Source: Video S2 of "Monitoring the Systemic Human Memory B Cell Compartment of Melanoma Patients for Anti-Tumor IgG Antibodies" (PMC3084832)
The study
The authors culture B cells from the blood of melanoma patients and healthy volunteers, screen the IgG antibodies they secrete for binding to melanoma cells, and test selected patient-derived antibodies in a live-cell assay of antibody-dependent cellular cytotoxicity.

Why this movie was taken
It is the negative control of that assay; Video S1 is the matching movie with another antibody from the same patient. A-375 human metastatic melanoma cells (green, live-cell dye Calcein AM) are in culture with U-937 human monocytic effector cells (blue, CellTracker Blue), added at 3 effectors per tumour cell. The U-937 cells were first incubated for 30 min with antibody 6_2D10, chosen because it did not bind A-375 cells in an earlier ELISA. Red is Ethidium homodimer-1 in the medium, which enters dead cells and labels their DNA. Single widefield view, 20x objective. The methods give one image every 5 min for 2 h; the file has 20 frames, so exact frame times are unsure. No clock or scale bar is visible.

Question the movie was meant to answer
What happens to the tumour cells and the monocytic cells over time with this antibody present, and does any cell take up the red dye?

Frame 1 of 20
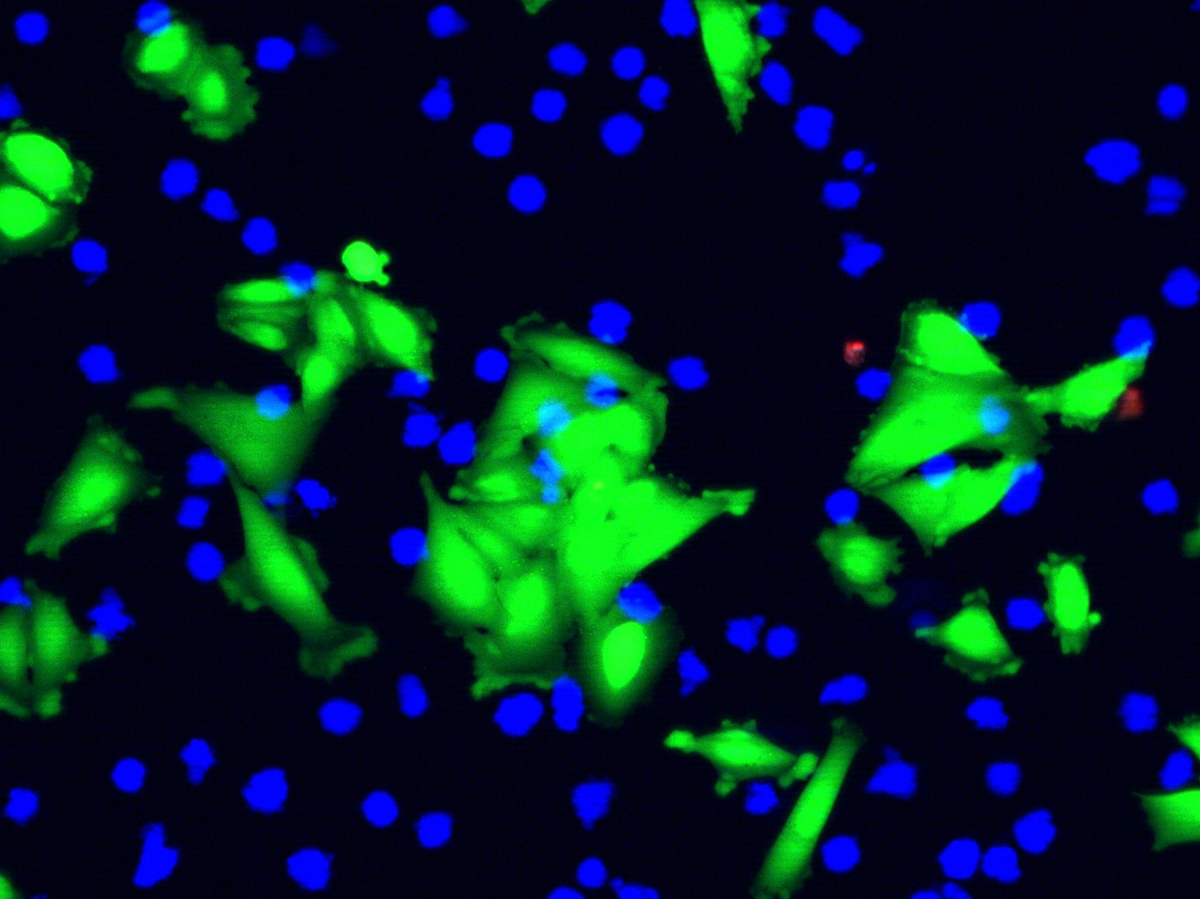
The A-375 melanoma cells begin alive and attached: their esterases have converted Calcein AM to calcein, and intact membranes are holding it in. They lie spread in islands or as single spindle-shaped cells, many with ruffled or knobbly edges that suggest active protrusion. One small, rounded bright cell, little larger than a U-937 cell, already carries a few bead-like blebs, so it may be poorly attached or stressed from the outset.

The U-937 monocytic cells, marked by CellTracker Blue, are mostly compact and scattered over the open substrate, with some touching or overlying tumour cells. U-937 cells are known to carry Fcγ receptors, including the high-affinity FcγRI, so the pre-incubation probably left some 6_2D10 IgG on their surface. In antibody-dependent cytotoxicity, the IgG's Fab arms must also grip tumour antigen, clustering the Fc receptors and triggering the effector to attack. Because 6_2D10 did not bind A-375 in ELISA, that bridge should be missing, and the movie tests what the two cell types do without it. Contact at this stage may simply reflect settling or ordinary adhesion.

Ethidium homodimer-1 marks only two small bodies clearly, both near the tumour group at the right. They show no obvious calcein or CellTracker, so they are probably cells or remnants that died before filming, and they set the baseline for any later death.

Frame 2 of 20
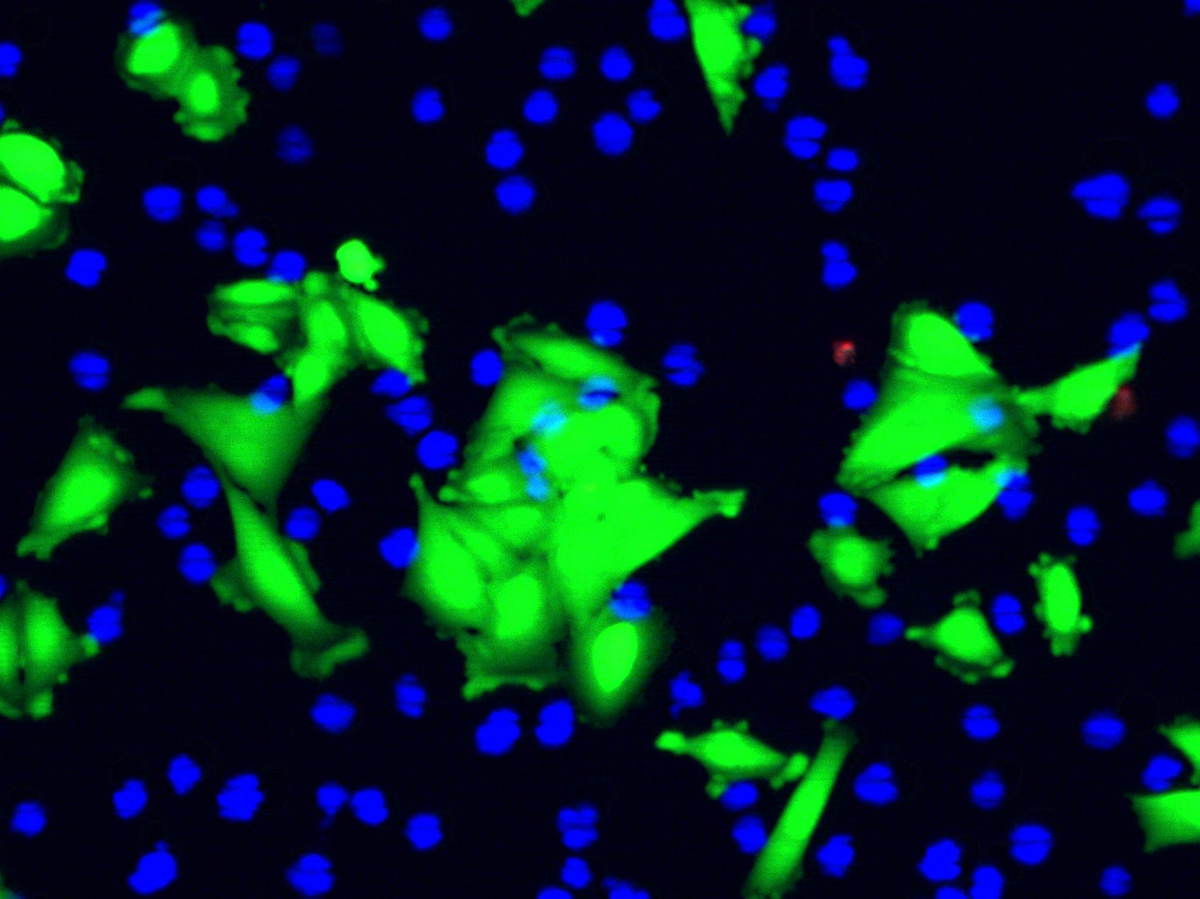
The melanoma cells stay intact and attached over this first interval. Each keeps its calcein and its overall outline, including those touched by U-937 cells, and only their knobbly margins and the broad end of the central-left spindle cell reshape slightly, as expected of living actin-driven edges. No new cell takes up ethidium homodimer-1; the two bodies from the start remain the only clear ones, which supports calling them earlier deaths.

The U-937 cells are the more mobile partners. About a quarter of them shift by roughly half a cell diameter or more relative to the tumour cells, and most of these go the same general way: the pair below the large island, for example, moves slightly away from it. Those overlying tumour cells scarcely move. A shared heading that ignores where the targets lie looks more like loosely settled cells carried by the medium than recruitment, although crawling may contribute. It fits a missing antibody bridge, but one interval is too short to rule out later attack. The matching horizontal notches across many U-937 cells are probably a capture artefact, not division.

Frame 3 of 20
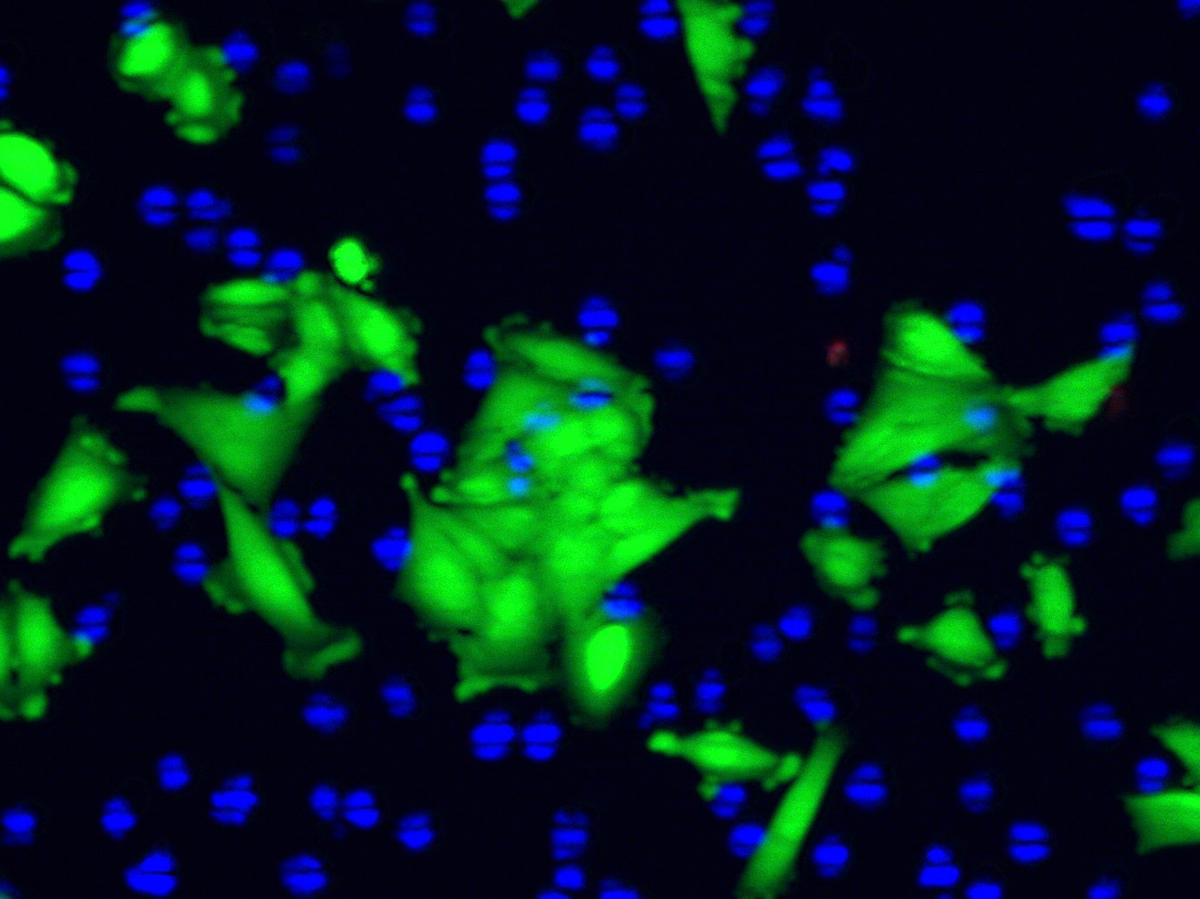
The melanoma cells stay alive through a second interval, and contact with U-937 cells has not yet become killing. U-937 cells still sit over the right-hand tumour group, in the gap between its cells and at the tip of its spindle-shaped neighbour, yet those tumour cells keep their outlines and fine edge projections, and none takes up ethidium homodimer-1. Calcein is dimmer in nearly every tumour cell, whether or not a U-937 cell touches it. Lysis would empty individual cells, so bleaching, a change in exposure or slow dye export is more likely. The two older dead bodies also look fainter.

Once the shared sideways drift of the whole field is discounted, most U-937 cells barely move. The dozen or so that shift clearly keep the heading of the previous interval, including a few below the large island that move away from it. Repeating one direction regardless of target position strengthens the idea of slow medium flow past loosely held cells. One U-937 cell at the left edge overlaps a tumour margin slightly more, and this still looks like antibody-independent contact.

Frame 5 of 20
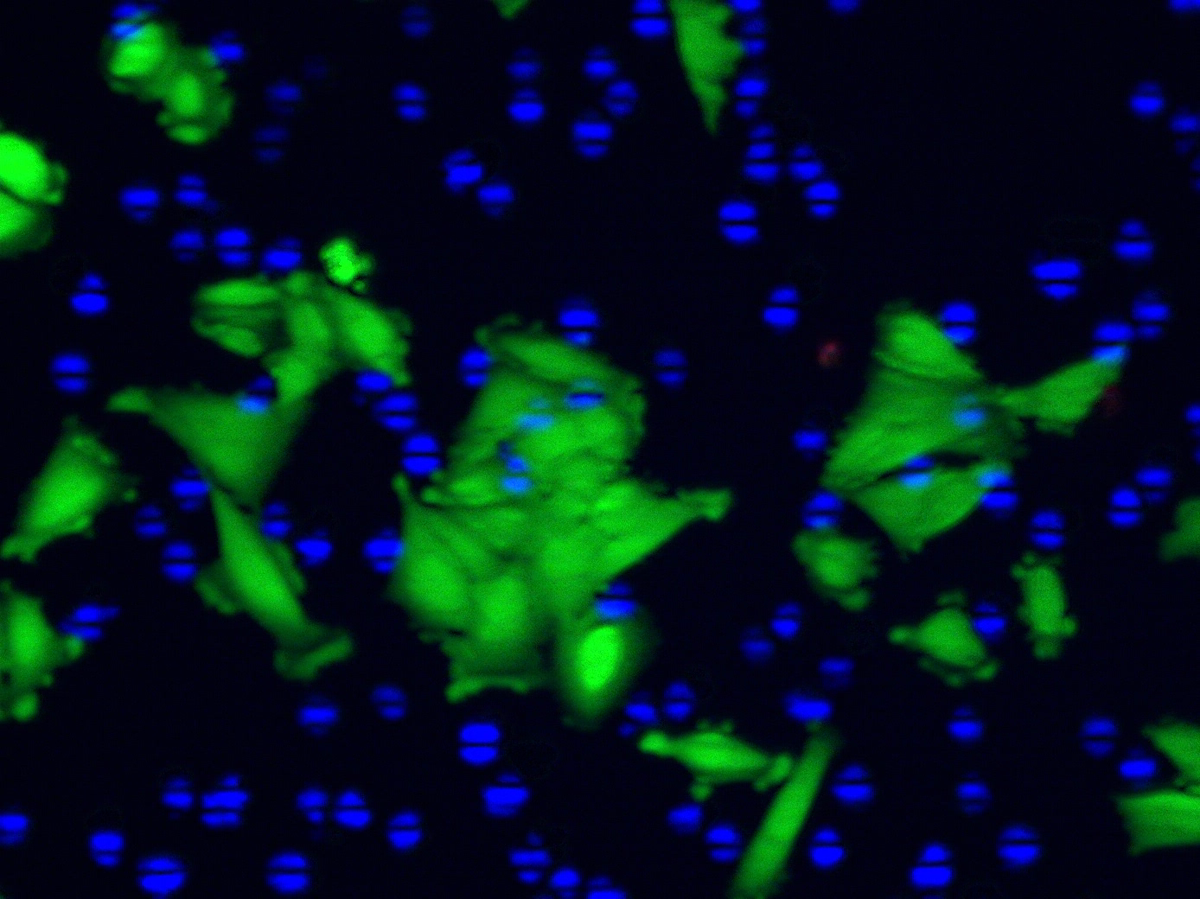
The U-937 cells now seem to behave as two groups. Those on tumour cells hold their places: the ones over the large island, at the upper edge of the broad cell on its lower side, in the gap of the right-hand group and on its spindle neighbour's tip stay with the same cells. Several on open substrate travel a cell diameter or more, including one that leaves the right-hand group's edge. Most of these keep broadly the earlier shared direction, past targets rather than into them, so gentle medium flow probably adds to crawling. Some contacts are therefore fairly stable, probably through ordinary adhesion, although trapping in crevices could also hold cells there.

Stable contact still has not led to lysis. The touched melanoma cells keep their outlines and calcein, which again fades across the whole population, and no new cell admits ethidium homodimer-1. The small, rounded tumour cell becomes more lobed, probably by further blebbing, but stays bright, so its membrane remains intact.

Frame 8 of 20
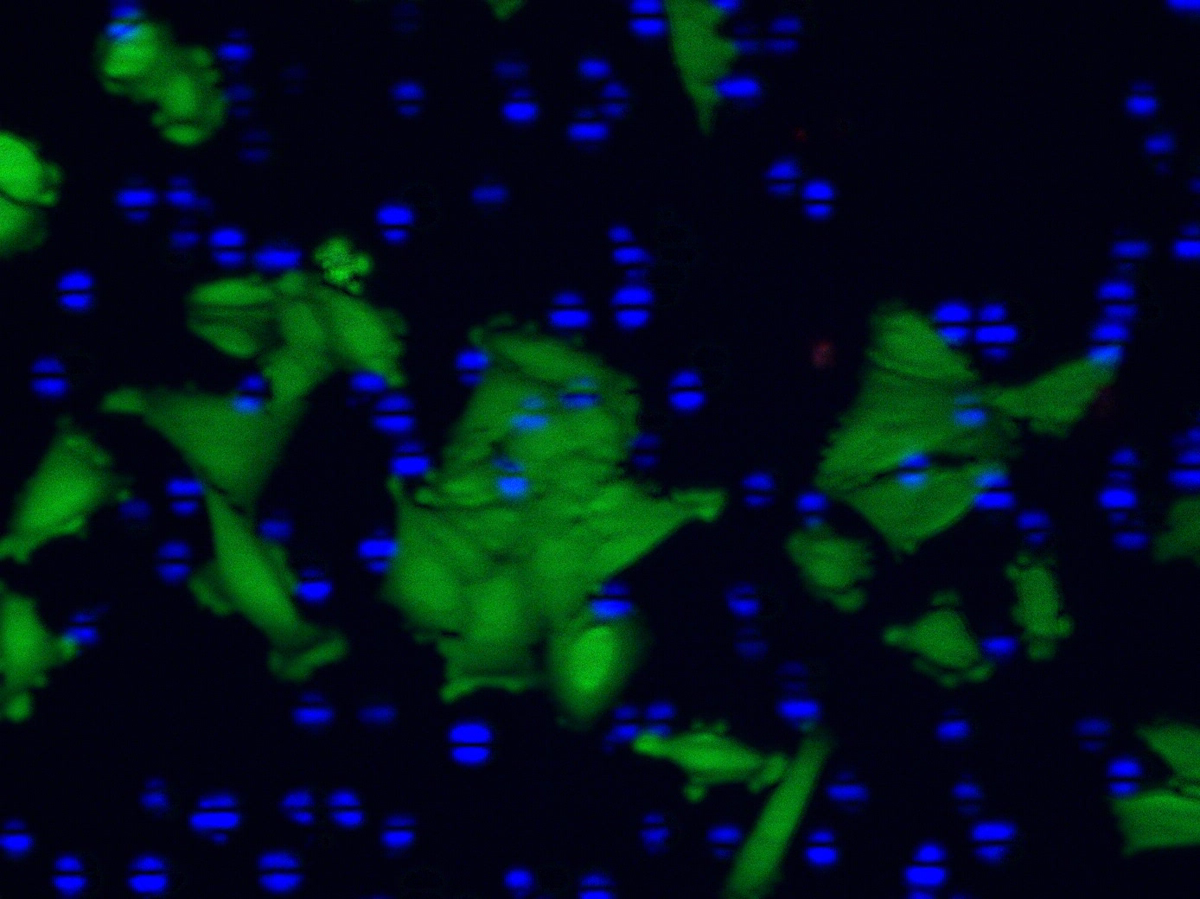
The medium is probably carrying the loosely held U-937 cells, while cell contact retains others. Several above and right of the large island travel the same diagonal, down and to the left, by up to a few cell diameters. A tiny ethidium-positive speck entering near the top drifts the same general way. Such a fragment cannot crawl, so this strengthens the flow explanation over directed migration. Two arrivals now sit beside other U-937 cells, at the upper edges of the large island and of the right-hand group; another slides along the large island's margin without stopping. The cells over both groups barely move.

Those lasting contacts still cause no visible killing: the touched melanoma cells keep their shape, and calcein fades in touched and untouched cells alike. The speck is probably debris, not a new death. The small rounded tumour cell has broken into a cluster of beads, with no U-937 cell clearly attached. It retains calcein and excludes ethidium, so early apoptosis independent of the effectors is possible.

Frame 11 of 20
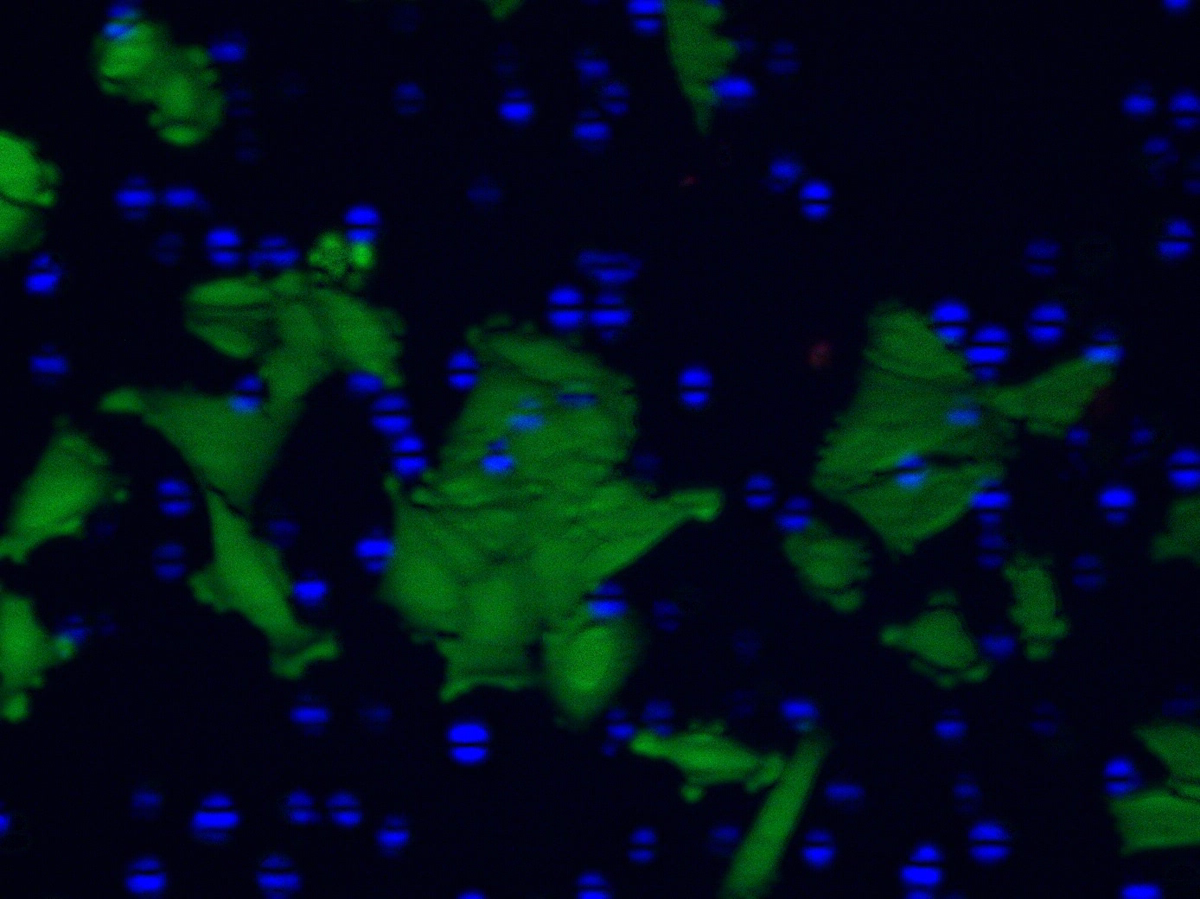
The melanoma cells survive another interval of contact without cytotoxicity, although passing U-937 cells keep reaching them. One drifts onto the small beaded tumour cell and stays touching it. That cell had already fragmented before contact, so this effector did not start its decline. Its beads loosen further and retain calcein unevenly, but they still exclude ethidium homodimer-1, which remains compatible with early apoptosis.

Loose U-937 cells continue mainly down or to the left, as does the ethidium-positive speck, which supports medium flow. Some stop beside other U-937 cells above the large island, so clustering there may reflect effector-effector adhesion rather than tumour recognition. One U-937 cell over that island instead shifts up and left by roughly half a cell diameter, suggesting that it crawls over the tumour surface while its two neighbours stay put.

The touched tumour cells keep their outlines. Calcein dims abruptly across the whole population at the end, so a shared optical change is likelier than simultaneous lysis.

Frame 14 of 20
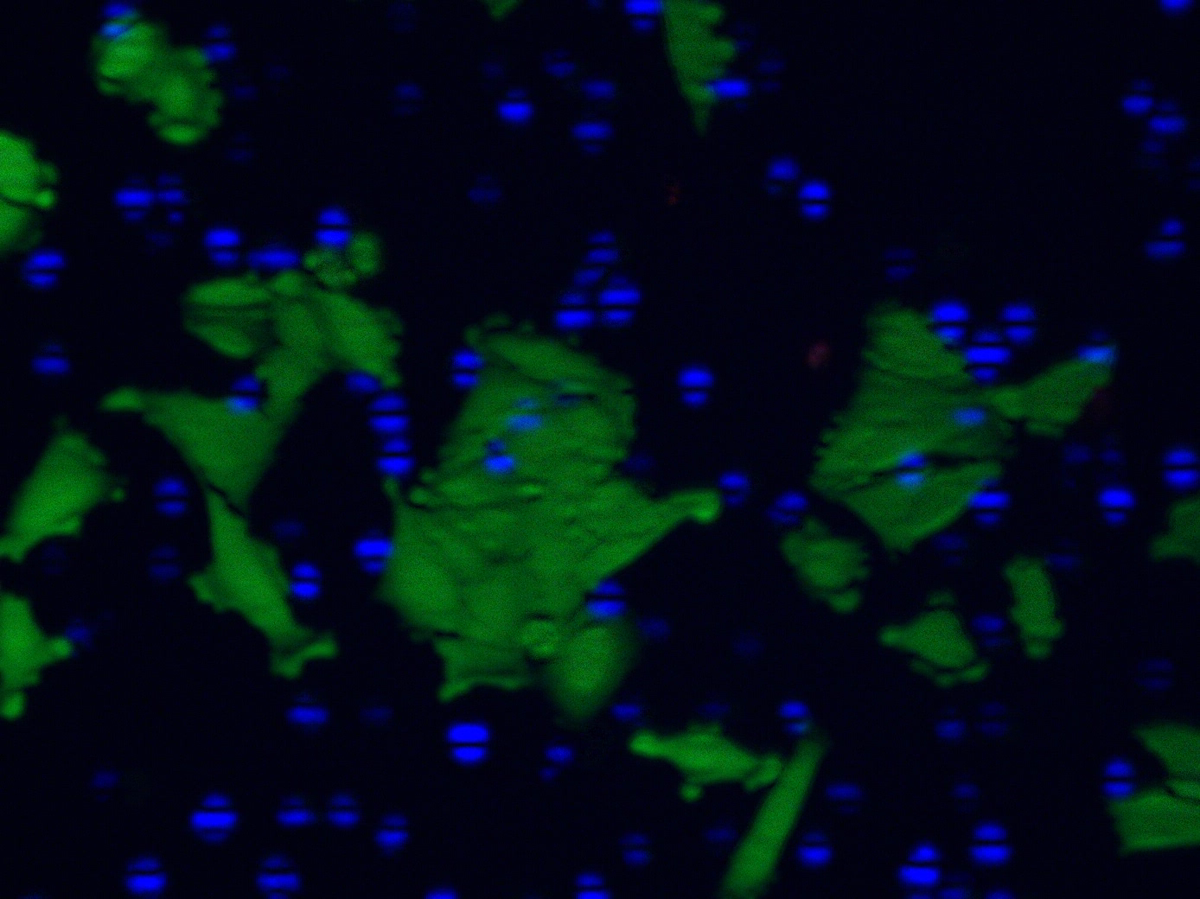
Three tumour structures are now losing calcein faster than the rest of the attached melanoma sheet. The beaded cell's right-hand lobe swells and dulls as the U-937 cell shifts from it toward the left-hand beads. A bright, round calcein-positive body also appears at the large island's lower edge, then dims and turns granular. It could be a large bleb or a rounded, dying cell, and no U-937 cell clearly touches it. The broad cell beside it fades too, from about 1.3 times to 1.1 times the brightness of the island's centre, with a U-937 cell still resting on its upper edge. All three are probably becoming leaky, although flattening could also dim the broad cell, and nothing here points to antibody as the cause. None clearly takes up ethidium homodimer-1, although that does not prove intact membranes, because fragments with little DNA would label weakly.

The spread tumour cells keep their outlines under persistent contact. Their calcein briefly brightens together before dimming again, supporting an optical cause, since lysed cells could not regain lost dye.

Loose U-937 cells keep drifting mostly leftward. One reaches the tip of the large island's arm and another nears the U-937 cluster by the right-hand group, with no visible attack.

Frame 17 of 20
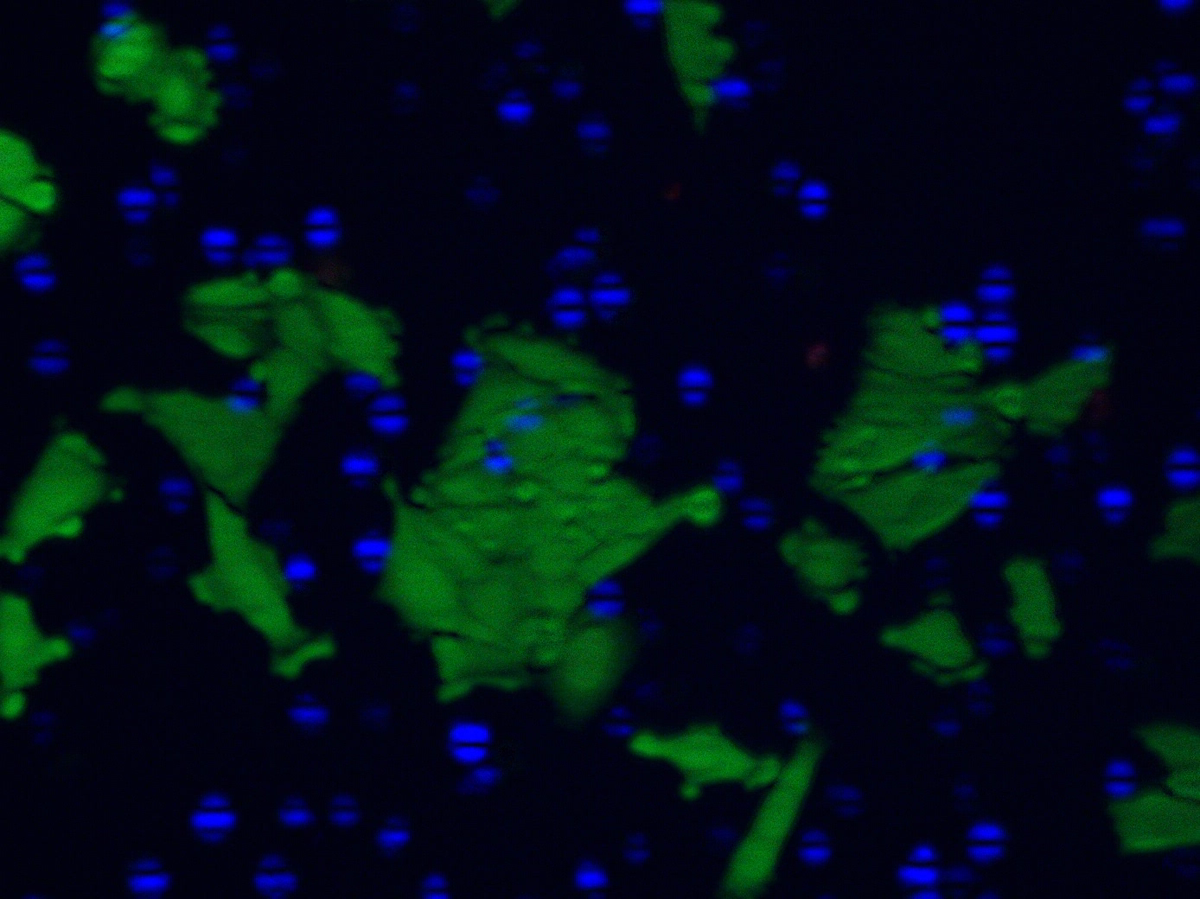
The small beaded tumour cell now dies completely, the first clear melanoma death in this movie. Its right-hand lobe fades first, then calcein vanishes from the whole cluster, and a faint ethidium homodimer-1 patch appears where the left-hand beads were and strengthens slightly. The membrane has therefore become permeable, letting calcein out and the DNA dye in. After the long beaded phase, this looks like apoptosis ending in secondary necrosis. The U-937 cell beside it may have hastened the end, but fragmentation preceded contact, so antibody-directed killing is unlikely.

The spread melanoma cells still hold calcein, and their shared brightness again dips and recovers, but their surfaces begin to change. The large island's arm swells into a rounded bulb at its tip, where a U-937 cell rests. Smooth bulges also grow from a cell at the left margin, with no U-937 cell against it, and from the right-hand group beside its U-937 cluster. These are probably large blebs, a sign of stress in touched and untouched cells alike. The round body at the large island's lower edge and the broad cell beside it keep fading without visible ethidium.

Most U-937 contacts stay loose: the pair between the two left-hand islands separates, while the cell in the right-hand group's gap shifts slightly.

